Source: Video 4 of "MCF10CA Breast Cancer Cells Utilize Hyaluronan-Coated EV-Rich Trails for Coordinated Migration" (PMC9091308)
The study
The authors compare two human breast cell lines of the MCF10 series, non-malignant MCF10A and malignant, metastatic MCF10CA. They measure hyaluronan (a large sugar polymer of the extracellular matrix) and vesicle release, and analyse how the cells migrate.

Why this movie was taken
It is part of the live imaging that follows single-cell movement and hyaluronan together. It shows MCF10CA cells in culture; no enzyme treatment is mentioned for this movie. Red is fHABC, a fluorescent probe that binds hyaluronan outside the cells; blue is NucBlue, a DNA dye marking nuclei. There is no stain for the cell body or membrane. Single panel, live confocal fluorescence imaging, one frame every 60 s for 60 min (61 frames), no printed clock or scale bar; scale not stated. The focus drifted and was readjusted a couple of times, so some changes in sharpness or brightness may come from focus.

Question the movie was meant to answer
How do the cells move over the hour, relative to each other and to the hyaluronan label around them?

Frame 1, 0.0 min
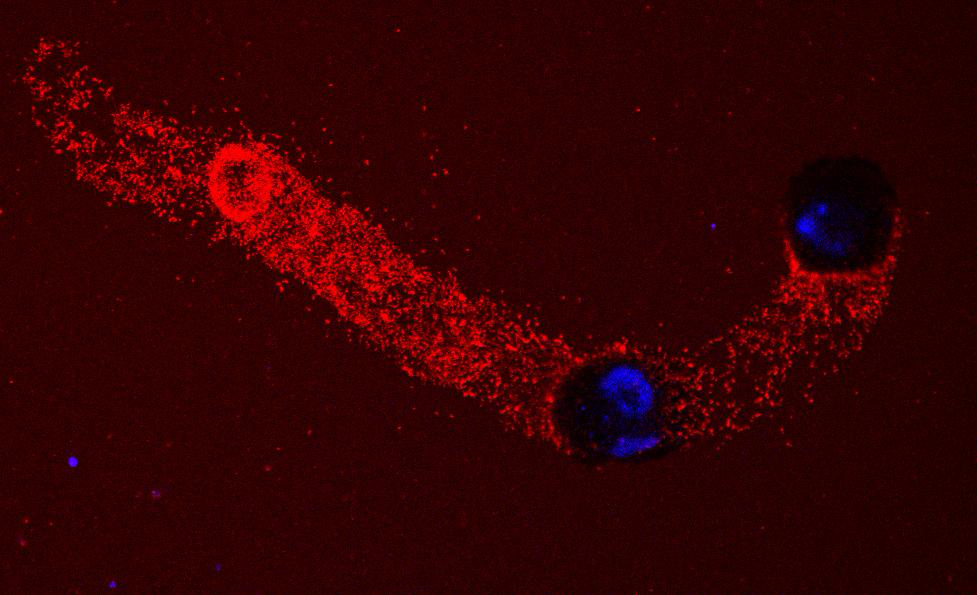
MCF10CA cells are malignant breast epithelial cells that make hyaluronan. In other cells, hyaluronan synthases in the plasma membrane extrude the polymer as they build it, so it can coat the cell, stay on shed vesicles or remain on the substrate. Crawling cells generally push out a leading edge by actin assembly and retract their rear, where coat and membrane can be left behind. The movie tests how that movement relates to the extracellular hyaluronan that fHABC reports.

Two rounded cell bodies show here as dark areas, because they exclude the free probe in the medium, with NucBlue-stained DNA inside. The middle one holds a ring-shaped nucleus and a separate flattened DNA body, so it could be two touching cells, a binucleate cell or one with a fragmented nucleus. Hyaluronan forms a granular band about as wide as a cell, running far beyond the middle body and also linking it to the other cell. That cell has hyaluronan gathered along the side facing the band and almost none on the opposite side, suggesting a rear and a front. The band is probably a track deposited during earlier migration, although one frame cannot show direction. A dense hyaluronan ring within it has no visible nucleus and may be a cell remnant or large vesicle.

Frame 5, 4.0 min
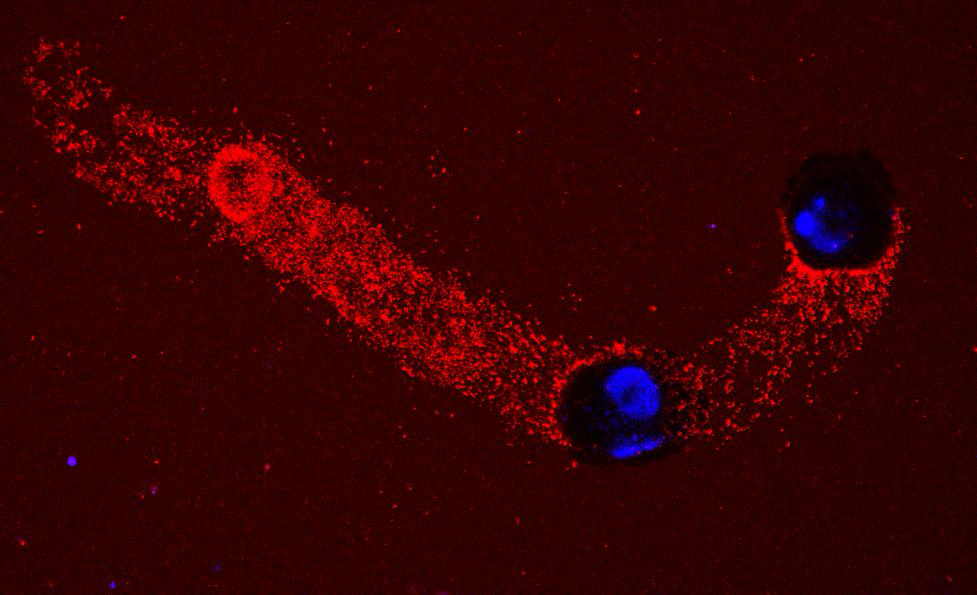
The two MCF10CA cells are creeping forward while the hyaluronan behind them stays put, which supports the idea of a deposited track. The upper cell has edged a small fraction of its diameter away from the band. Its hyaluronan-poor side has advanced with a faintly scalloped edge, probably actin-driven protrusion, and its rear has followed. Hyaluronan still lines that rear densely, as if coat is gathering where membrane retracts, though the line's greater crispness and the brighter nuclei may reflect focus.

The middle cell's round nucleus and trailing margin have shifted slightly away from the long band, toward the sparser track behind the upper cell. Dark patches between hyaluronan granules ahead of it suggest a thin lamella spreading among or beneath them, so it may be following its neighbour's path. The granules and nucleus-free ring keep their pattern, so they are probably anchored to the substrate rather than dragged along. The flattened DNA body hardly moves, leaving its identity unresolved.

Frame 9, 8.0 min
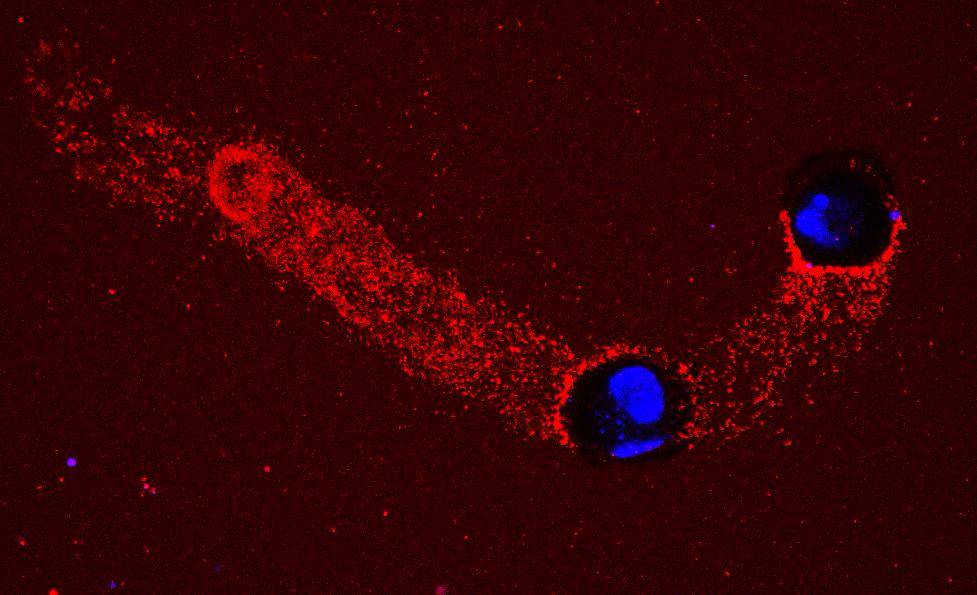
The MCF10CA cells keep creeping, and the upper cell moves as a unit: its front, nucleus and hyaluronan-lined rear each advance by about 3% of its length, so protrusion and retraction are in step. The middle cell's nucleus and trailing margin shift by a similar amount toward the sparser track, leaving the long band behind.

The dark area ahead of the middle nucleus looks more continuous, and a denser hyaluronan rim now wraps the band-facing side. The long track's far end fades gradually over the same minutes while its granules and the nucleus-free ring keep their positions. A rising plane of focus would explain all of this, by showing more of the coated cell body and less of the substrate, so I cannot claim that the body has filled in its lamella or that coat has been swept rearward. The middle nucleus now looks solid and oval, so its earlier ring shape was probably a matter of optical section.

A round body positive for both NucBlue and fHABC comes into view on the upper cell's flank at 5 to 6 min and stays there. It could be a shed DNA-carrying vesicle or debris caught in the coat.

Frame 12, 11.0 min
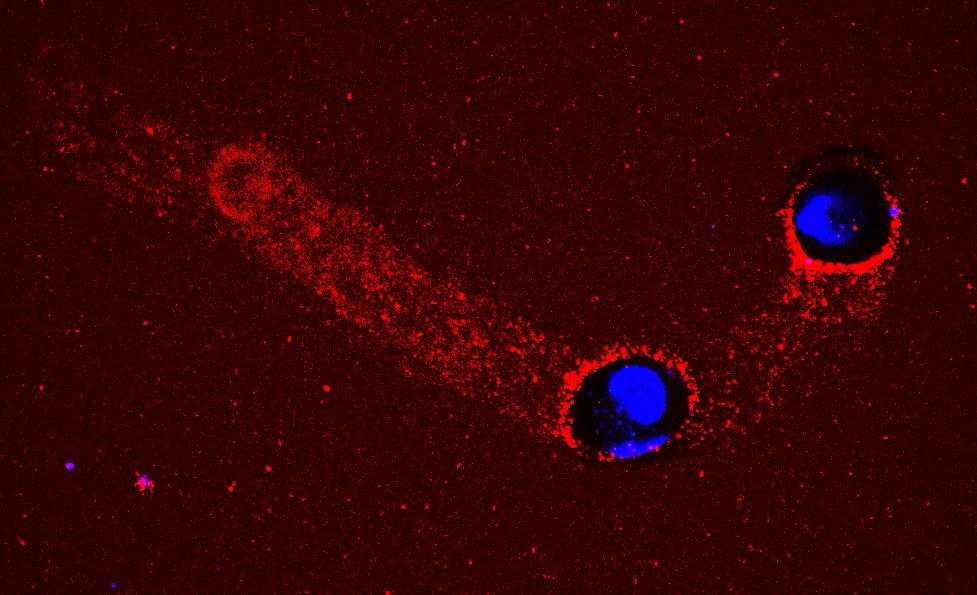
The cells move little in these three minutes; the main change is that the focus appears to have risen off the substrate, exposing how hyaluronan is arranged higher on the cell bodies. Both tracks fade together while their granules and the nucleus-free ring keep their positions, as expected for a deposit lying flat beneath the plane of focus rather than one being degraded.

The middle cell's nucleus barely shifts, but its outline becomes rounder and hyaluronan granules now line most of its perimeter, including the side facing its neighbour. At this height, then, its coat wraps the body rather than being confined to the rear.

The upper cell remains more polarized: hyaluronan is thickest at its rear, with only a fine dotted arc toward the front. A faint dark crescent beyond that arc is probably its thin lamella, extending ahead of the taller body. Its separate DNA lobes now merge, suggesting a single lobed nucleus.

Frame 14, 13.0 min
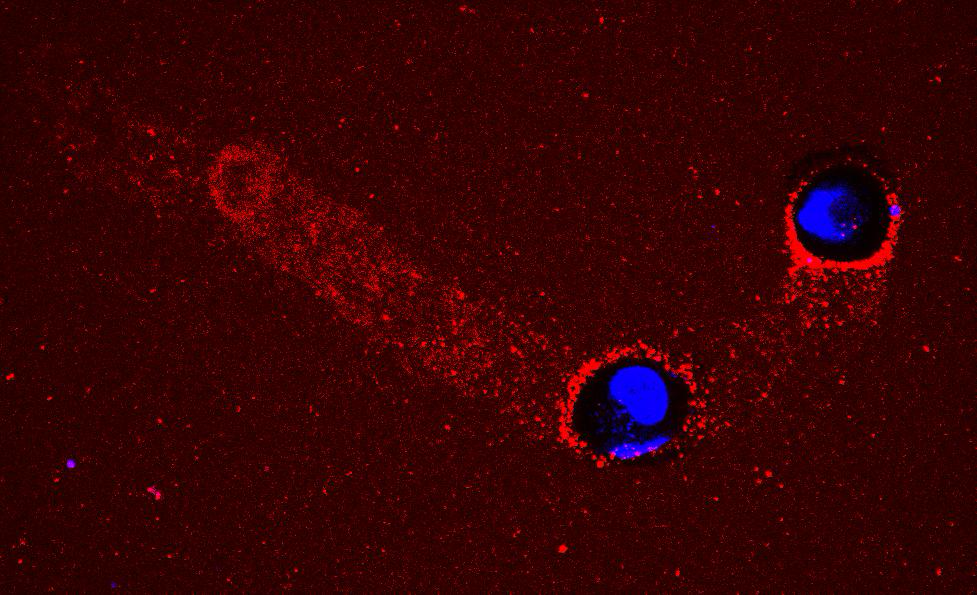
Neither MCF10CA cell migrates measurably over these two minutes: both nuclei and the upper cell's dense hyaluronan rear hold their places, so any crawling is too slow or intermittent to resolve here. The tracks dim again, most at their far ends, while the nucleus-free ring stays put. Continued upward focus drift explains this better than hyaluronan breakdown.

Close to the cells, the hyaluronan stays bright. Behind the upper cell's rear, it appears as distinct coarse granules, which probably hang from the taller cell body and slope down to the substrate, as if coat were still being drawn off into the track. The middle cell's coat looks looser on the side facing its neighbour, with granules scattered just outside its edge. They could be detaching vesicles or coat on fine protrusions, but without a membrane stain I can't tell which. Many specks in the surrounding medium change position from minute to minute, so they are probably floating hyaluronan-bearing particles, unlike the anchored track.

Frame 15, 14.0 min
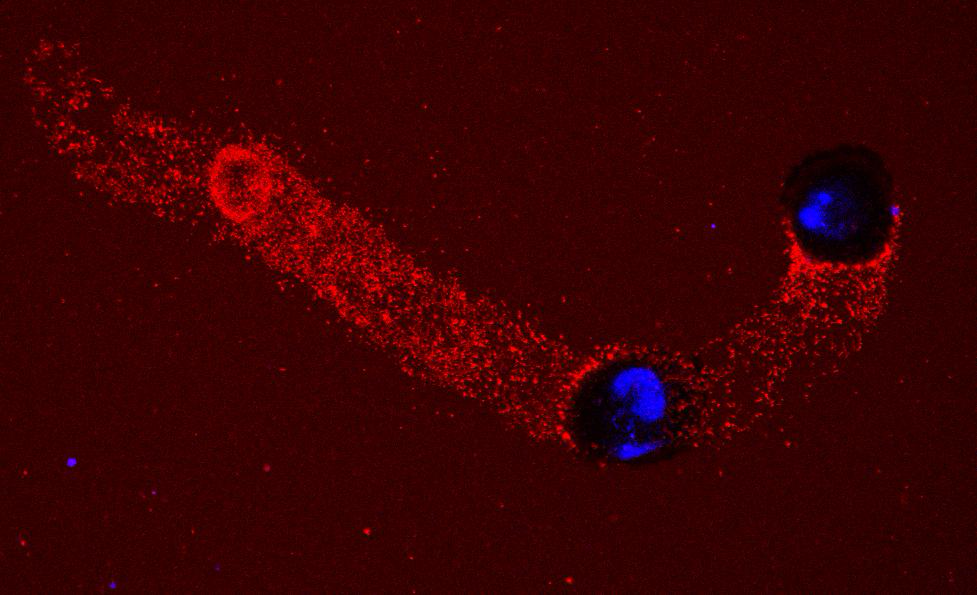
The hyaluronan track was intact all along. With the focus back near the substrate, the whole deposit returns within one minute, out to its frayed far end, with the nucleus-free ring in the same place. That is far too fast for new synthesis, so the earlier fading was not breakdown.

Neither cell body has clearly moved, but this lower plane shows how each meets the substrate. The upper cell's base spreads forward as a broad, scalloped dark margin almost free of hyaluronan, probably its lamella, while dense hyaluronan at its rear runs straight into the track. No granules show beneath its rear half, although those just behind it are sharp. The middle cell instead has granules within the dark area on the side facing its neighbour, in the same pattern as at the start, so its lamella probably spreads over or among anchored granules without moving them.

Both nuclei look lobed here but fuller in the higher plane, consistent with lobed or indented undersides rather than fragmentation. The middle cell's flattened DNA body remains separate and unexplained.

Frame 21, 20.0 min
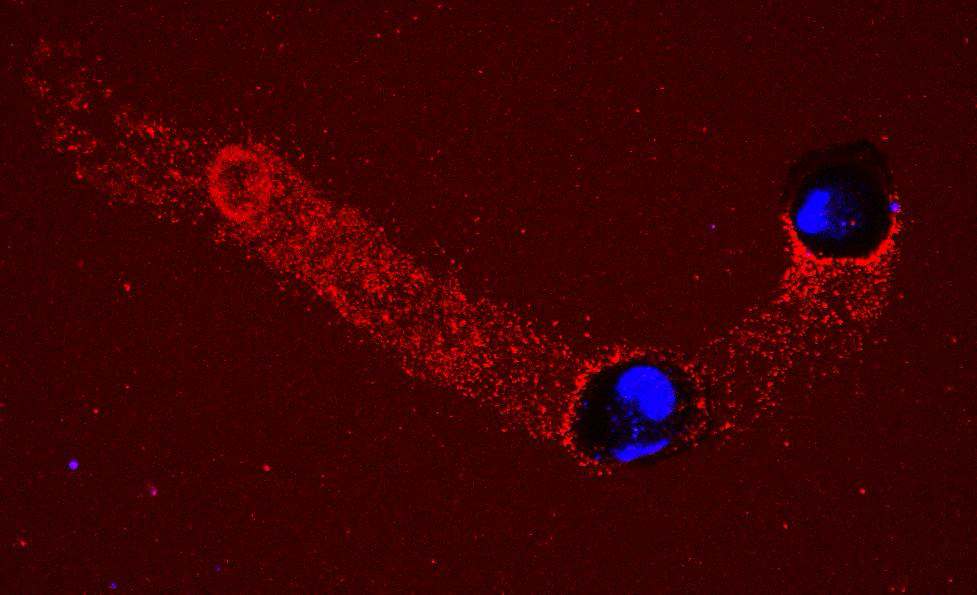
Both MCF10CA cells crawl only slightly over these six minutes, leaving the anchored track and nucleus-free ring in place. The upper cell's front reaches a little farther as a lobed, hyaluronan-free crescent, probably its lamella, and its rear edges forward slightly, still pressed against dense hyaluronan. Its nucleus barely shifts, so this is slow creeping rather than a stride.

The middle cell's nucleus moves slightly toward its neighbour and looks fuller, while curved dark lines and granules appear along that side. These could be ruffles pushing through the coat, but the gradually dimming track suggests the focus is rising again, which would alter both features.

A bright hyaluronan clump appears at the long track's edge at 16 min, shifts across it over three minutes, then disappears. It was probably a floating aggregate that never anchored, unlike the deposit. A hyaluronan speck persists within the upper cell's outline beside its nucleus; it may be internalized, or attached above or beneath the cell.

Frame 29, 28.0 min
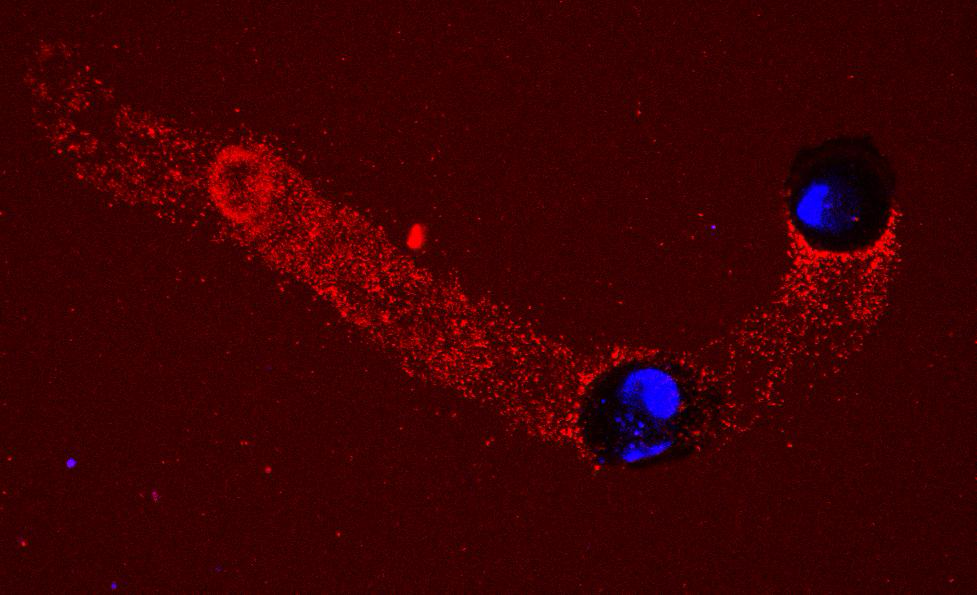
The upper MCF10CA cell advances as a whole, and the visible hyaluronan track behind it grows longer. Its front, nucleus and rear each move forward by about 6% of its length, so protrusion and retraction are in step. The dense hyaluronan edge keeps pace while granules farther back stay put, and granules now occupy ground that looked bare beneath its rear. This supports deposition during migration, probably as coat or vesicles left by retracting membrane, although hyaluronan hidden from the probe under the cell could also be uncovered. The speck beside its nucleus moves with the cell, so it is attached or internalized.

The middle cell creeps along the sparser track, its rear withdrawing from the long one, but the gap between the nuclei hardly changes because its neighbour moves off. Dark gaps reopen between granules ahead of it, probably a lamella, as focus returns near the substrate at about 25 min; its thinner rear coat may also be focus. The flattened DNA body shifts with the nucleus, favouring one binucleate or fragmented-nucleus cell, though two adherent cells remain possible.

A hyaluronan clump over the long track at 21 min travels about half a cell diameter by 28 min, turning as it passes the edge, so it is probably floating.

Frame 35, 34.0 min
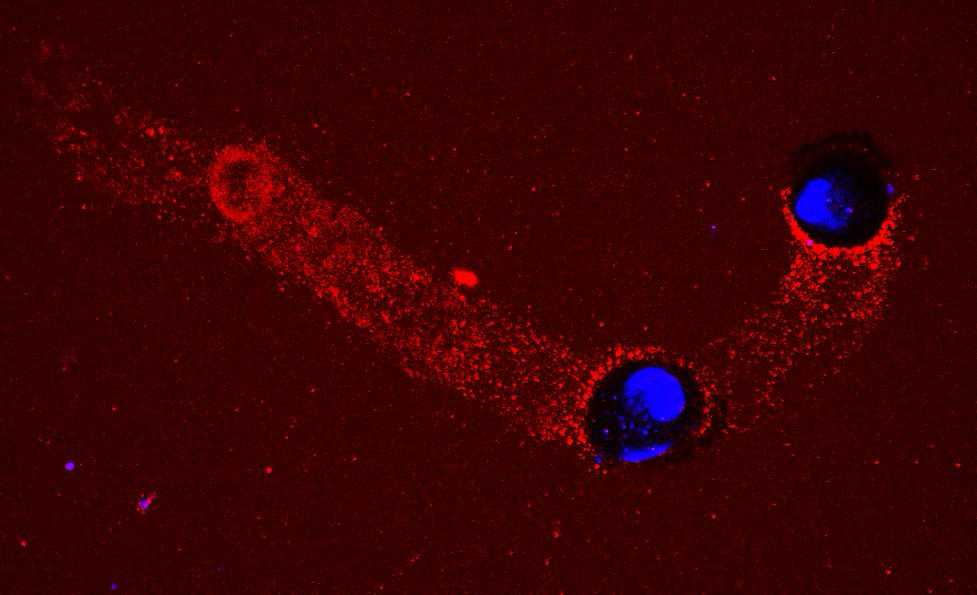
Both MCF10CA cells keep creeping, but by only a few percent of their diameter in six minutes. The upper cell's lamella extends slightly and breaks into more distinct lobes, while its nucleus and hyaluronan-lined rear edge forward by about as much. Its dense coat now also climbs the flanks, and granules ring more of the middle cell. Because the anchored track dims at its far end at the same time, this is probably a higher focal plane rather than new coat.

The middle cell's nucleus and trailing margin shift slightly along the sparser track, whereas the flattened DNA body stays almost put, weakening my claim that the two move together. NucBlue-positive specks between them could be nuclear fragments, micronuclei or engulfed debris.

A hyaluronan clump blurs after 28 min, stays faintly visible at 29 and 31 min, and is sharp again from 32 min, when it moves on toward the middle cell. It is probably one aggregate drifting in and out of focus above the fixed deposit; nothing shows a tether.

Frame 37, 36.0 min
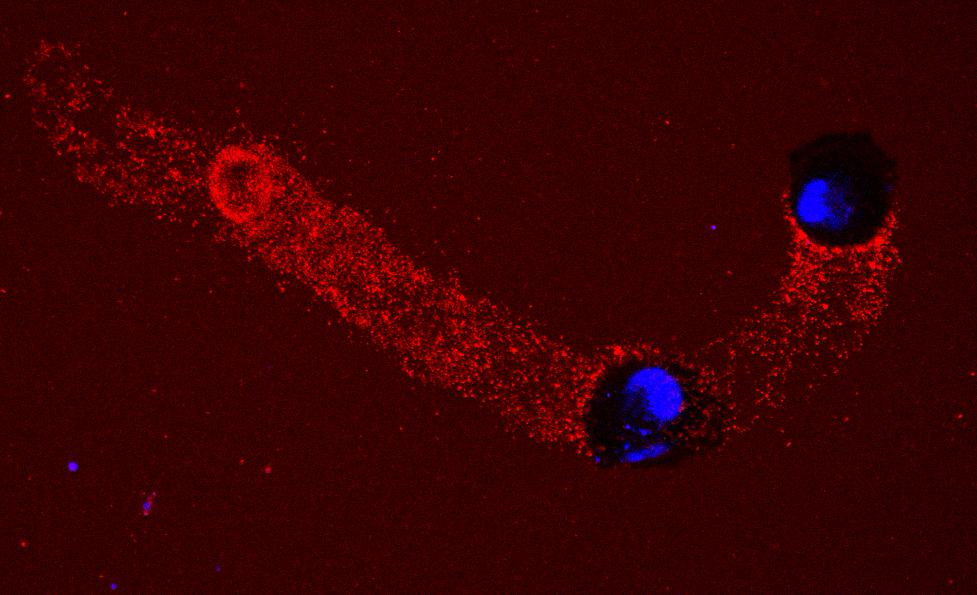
Neither MCF10CA cell migrates measurably in these two minutes; the focus drops back to the substrate between 35 and 36 min and shows how each cell sits on its hyaluronan. The long track returns complete to its far end within one minute, too fast for synthesis, while its granules and the nucleus-free ring hold their places.

At its base, the upper cell spreads forward as a broad dark margin that excludes the probe, probably its lamella, and the coat along its flanks thins. This supports my reading that the climbing coat at 34 min was a higher plane. The speck beside its nucleus and the round DNA body on its flank both dim at this level, so they probably lie higher in or on the cell rather than beneath it. The middle cell again shows dark gaps among granules toward its neighbour. Those granules sit where they were at the start of the movie, so its lamella is probably passing over the sparser track and leaving it in place.

The hyaluronan clump had already left view by 35 min, before the refocus, so it probably drifted out of the plane.

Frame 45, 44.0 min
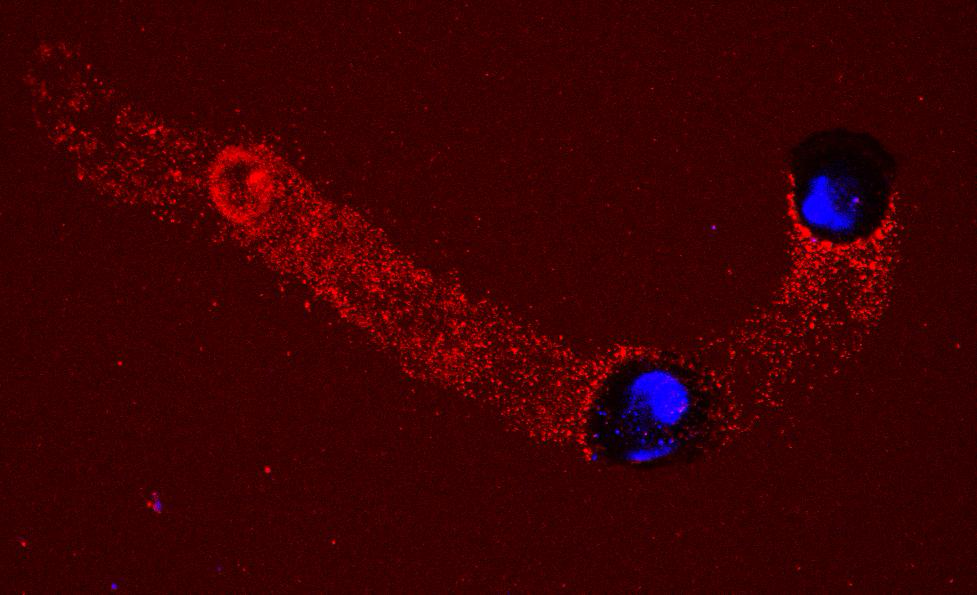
Both MCF10CA cells keep creeping while their hyaluronan tracks stay anchored. The upper cell's front and hyaluronan-lined rear have each edged forward by only a few percent of its diameter in eight minutes, with the dense granular edge still pressed against the rear, consistent with continuing deposition. The middle cell's round nucleus shifts slightly onto the sparser track, but its trailing margin barely withdraws.

Hyaluronan granules now show within the outline of the middle cell's nucleus, on its advancing side. They match the pattern that lay on this ground at 0 min, before the nucleus reached it, so they are track granules seen beneath the cell rather than internalized vesicles. The cell is therefore crawling over its sparser track without dragging those granules along. Other double-positive specks nearer its rear do not match the old track and may be debris or vesicles.

The far end of the long track dims gradually as focus rises again, so the upper cell's thicker flank coat is not clear evidence of remodelling. The speck beside the upper nucleus returns at this level, supporting a position inside or on top of the cell.

A hyaluronan clump hovers over the long track from 38 to 43 min, then vanishes. A second, already at the nucleus-free ring by 43 min, lies within it at 44 min; the two are seen together, so they are separate mobile aggregates above the deposit.

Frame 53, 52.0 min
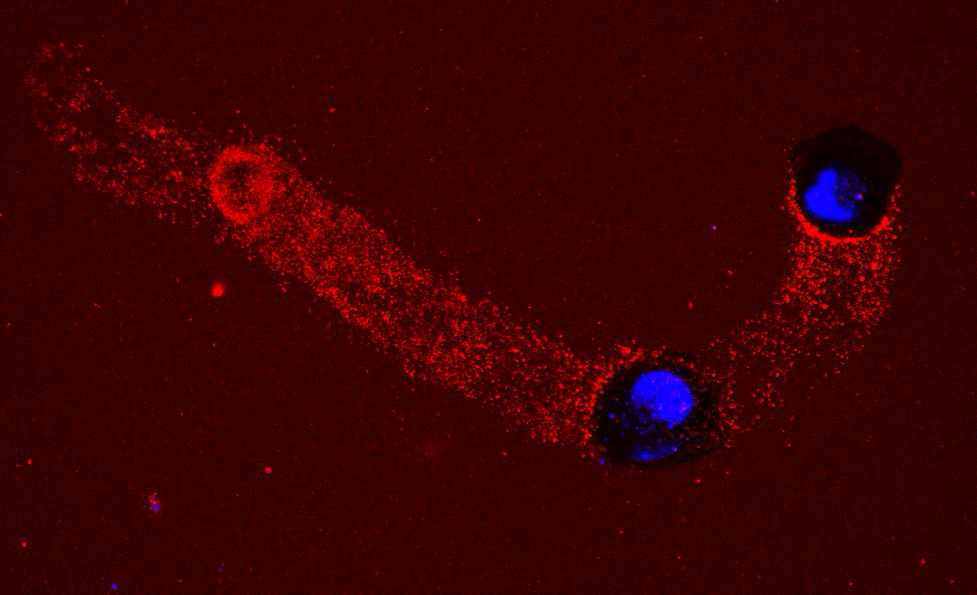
Both MCF10CA cells keep creeping along their separate paths while the hyaluronan deposit stays fixed. The upper cell's nucleus and rear move forward by about 6% of its length, roughly twice as far as its lobed front, probably its lamella, so the cell shortens slightly as its rear retracts. That rear is now edged by a crisper, nearly continuous hyaluronan line that still runs into the track. The middle cell's trailing margin and round nucleus also edge along the sparser track, leaving granules behind on the substrate; the gap between the two nuclei widens a little because its neighbour moves off faster.

The middle cell's flattened DNA body and many NucBlue specks dim from about 48 min, while its round nucleus stays bright. This probably reflects a lower focal plane rather than DNA loss, with the specks lying higher in or on the cell. The broader dark area on its neighbour-facing side may therefore be its base coming into view as much as new spreading.

A hyaluronan clump at the long track's edge moves about half a cell diameter away between 47 and 51 min, then blurs almost out of sight. It travels far faster than either cell, as expected for a drifting aggregate.

